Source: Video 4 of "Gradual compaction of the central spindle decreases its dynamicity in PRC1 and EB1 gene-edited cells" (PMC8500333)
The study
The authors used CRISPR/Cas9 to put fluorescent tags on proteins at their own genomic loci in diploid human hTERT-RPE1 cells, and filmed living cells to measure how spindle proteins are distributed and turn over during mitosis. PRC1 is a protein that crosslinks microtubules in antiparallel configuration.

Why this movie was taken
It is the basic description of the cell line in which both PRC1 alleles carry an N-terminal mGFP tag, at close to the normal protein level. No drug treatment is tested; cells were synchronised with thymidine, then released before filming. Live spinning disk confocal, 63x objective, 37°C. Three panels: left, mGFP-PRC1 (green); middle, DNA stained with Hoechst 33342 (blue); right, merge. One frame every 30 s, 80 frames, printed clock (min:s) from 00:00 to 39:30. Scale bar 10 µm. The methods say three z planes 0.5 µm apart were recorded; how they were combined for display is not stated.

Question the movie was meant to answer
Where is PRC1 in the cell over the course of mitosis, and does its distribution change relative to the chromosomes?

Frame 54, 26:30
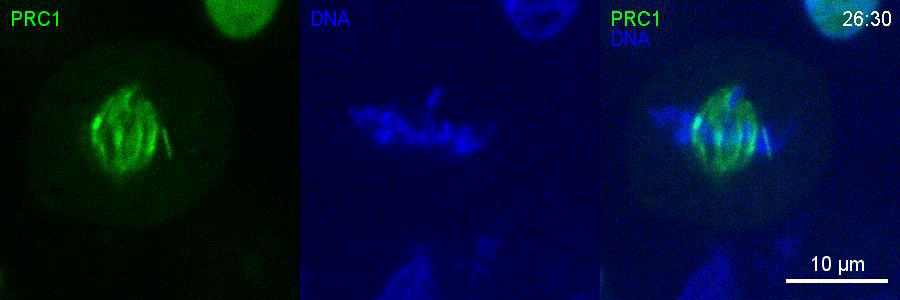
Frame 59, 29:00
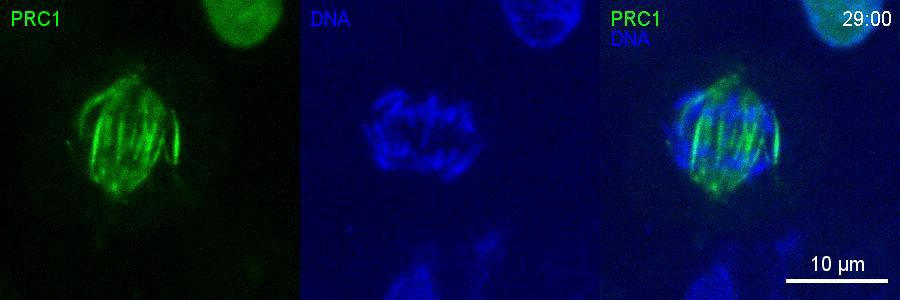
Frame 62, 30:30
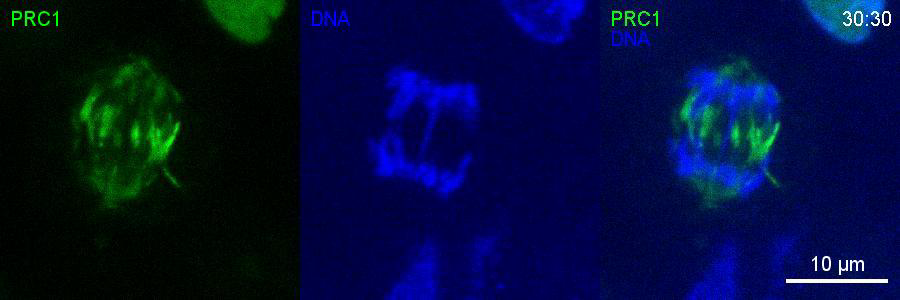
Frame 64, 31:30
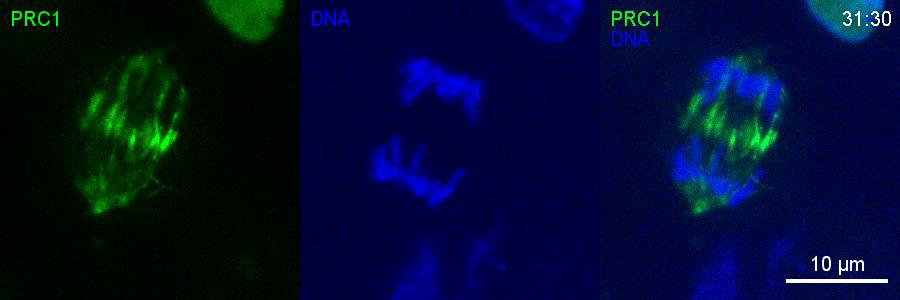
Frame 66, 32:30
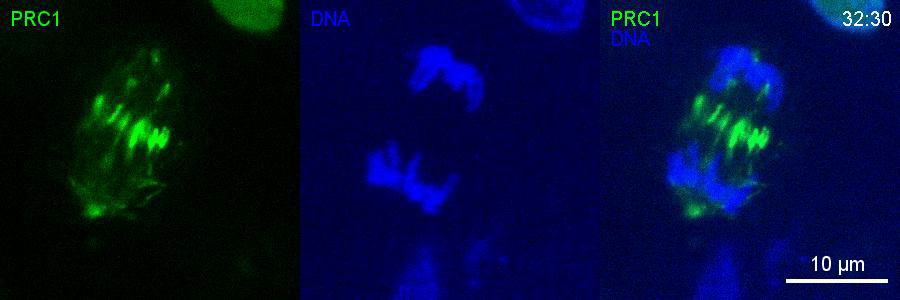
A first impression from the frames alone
A PRC1-coated fibre outside the main spindle survives for minutes, straightens and brightens as anaphase begins. Seen: a faint fibre splays off the spindle flank by 24:30. It is curved at 25:30 and straight by 26:30-27:00. At 28:00 it is one of the brightest PRC1 structures, running along the outside of the plate edge, and by 29:00 it is bowed alongside the spindle. Earlier PRC1 fibres outside the spindle disappeared within about a minute. The later midzone is also brightest on this flank (30:00-32:30), where bright bundles converge on an outward-projecting fibre at 30:30; continuity between the two fibres is not proven. Established: PRC1 prefers antiparallel overlaps and binds more strongly when CDK1 falls. Inference: the fibre may be an isolated antiparallel overlap, perhaps between astral or peripheral microtubules from both poles, that is stabilised by PRC1 and later joins the midzone. It would then be a natural single-bundle reporter of PRC1 loading. A peripheral bridging fibre or a parallel bundle are alternatives.

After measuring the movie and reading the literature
A lone outer spindle fibre gains PRC1
In one dividing human cell, a single fibre beside the main spindle stayed visible for about five minutes and became about twice as bright in the crosslinker PRC1 around the time the chromosomes began to separate; it is probably an outlying ordinary overlap bundle, but its microtubules were not imaged.

The deciding tests could not be run: this cell has no tubulin or EB1 label, only 1 um of depth was recorded, and no other movie follows a cell through late metaphase long enough. What follows is one fibre in one cell.

Late in metaphase, a PRC1-coated fibre separates from the right side of the spindle. It is faint at 24:30 and present in every frame until about 29:30-30:00. From 25:30 a gap near cytoplasmic level separates most of it from the spindle body. Its signal above cytoplasm is 63-68 for three frames, steps to 117 at 27:00 and reaches 149 at 28:00, without saturation. A persistent fibre that brightens about twofold is therefore real.

Several details need correction. The fibre is outside the PRC1 spindle body but not outside the plate: 71-100% of it overlies DNA until 28:00. The straightening is two or three pixels and reverses. One earlier extra-spindle fibre lasts 1.5-2 min. The outward-pointing fibre at 30:30 is a separate object, and continuity with the midzone is unproven.

The fibre brightens as PRC1 leaves the cytoplasm. Summed spindle PRC1 climbs from 459k to 746k between 26:30 and 29:30, cytoplasmic PRC1 falls from 10 to 3, and DNA first spreads at 28:00. But the spindle area grows as well, PRC1 per area stays about flat, and inner bundles brighten little. The fibre thus gains more than its neighbours, which may reflect biology or focus. Release from CDK1 inhibition is inferred, not tested.

The likeliest identity is a peripheral antiparallel bundle near the outermost chromosomes (60%). It crosses the plate, its 3-6 um length resembles the 4.5 um overlap of outermost bridging fibres in HeLa, and it ends bowed beside the spindle while an arc appears on the opposite flank. The main objection is geometry: until 28:30 it points 5-6 um wide of the lower spindle tip, so an upper-pole bundle captured later remains possible (20%).

None of the three other movies opened shows a repeat, and none is a fair test. Isolated PRC1 fibres beside the spindle do appear in anaphase in two of them, so the sight is less exceptional.

The paper prints the fibre in Fig 2A at 28:00 but the passages read do not mention it, and its axial kymographs do not isolate it. Outer PRC1 bundles and the rise at anaphase onset are already published. What is left is a clear single example, of modest interest as a possible single-bundle readout.

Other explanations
1. Bundle anchored mainly at the upper pole (astral/polar), later captured by lower-pole microtubules. About 20%. For: splayed geometry and poor line-up with the lower pole, later bowing in. Against: it crosses the plate with overlap-like length; no pole attachment is seen. PRC1 signal alone cannot separate this from a bridging fibre.
2. Ordinary bundle moving into focus or tilting, so that the brightening and length change are largely optical. About 14%, and plausible as a contributor. For: three planes spanning only 1 um, jumpy values (117, 107, 149), fibre absent in frame 49, and inner bundles that do not brighten equally. Against: intensity stays at 107-149 over six frames while cytoplasmic PRC1 falls.
3. More microtubules rather than more PRC1 per microtubule. Cannot be tested; compatible with all the above. About 5% as the sole cause.
4. Display, saturation, duplicate-frame or bleaching artefact. Under 1%: no saturated fibre pixels, no duplicate frames, and bleaching would dim it.

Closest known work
Nearest: PMC4728446 (passages read): HeLa PRC1-GFP, outermost bridging fibres with 4.5 um antiparallel overlap; PRC1 signal rises at the metaphase-anaphase transition; a laser-cut outermost fibre moves outward with its PRC1. Same: outer, individually visible PRC1 bundle and the rise. Left as new: one spontaneously separated fibre followed through anaphase onset in one RPE1 cell with endogenous PRC1.
PMC9701229 (passages read): PRC1 overlap bundles form in prometaphase, most with a kinetochore on the outer side. Differs in stage.
PMC13081819 (passages read): single outer midzone bundles individually recognised and pulled in anaphase; differs in stage and manipulation.
PMC10620760 (passages read): CDK1 phosphorylation of PRC1 T470/T481 and proposed downregulation of bundling; mechanism only.
PMC7924949 (not opened, abstract only): PRC1 removal and bridging-fibre overlap length in metaphase.

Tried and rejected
Hessian ridge detector for extra-spindle fibres: missed the fibre in frames 55-57 and all fainter earlier ones, so its blanks were not used. Row-wise valley detector across movies: false hits in V4 metaphase (27 rows in frame 32, 20 in frame 44) and unstable counts in V3, so its cross-movie results carry no weight; the cross-movie statement rests on viewing. EB1 kymograph along the isolated late-anaphase PRC1 fibre in V3: a few tracks, polarity unreadable. Spindle sum after frame 61: mask shrank, not used. Chord deviation as straightening: change of 2-3 pixels. V5 mid-anaphase isolated fibre: maximum above background in a fixed box rises 11 to 49 in 56 s, but it is already in anaphase, tilted, and possibly moving through focus.

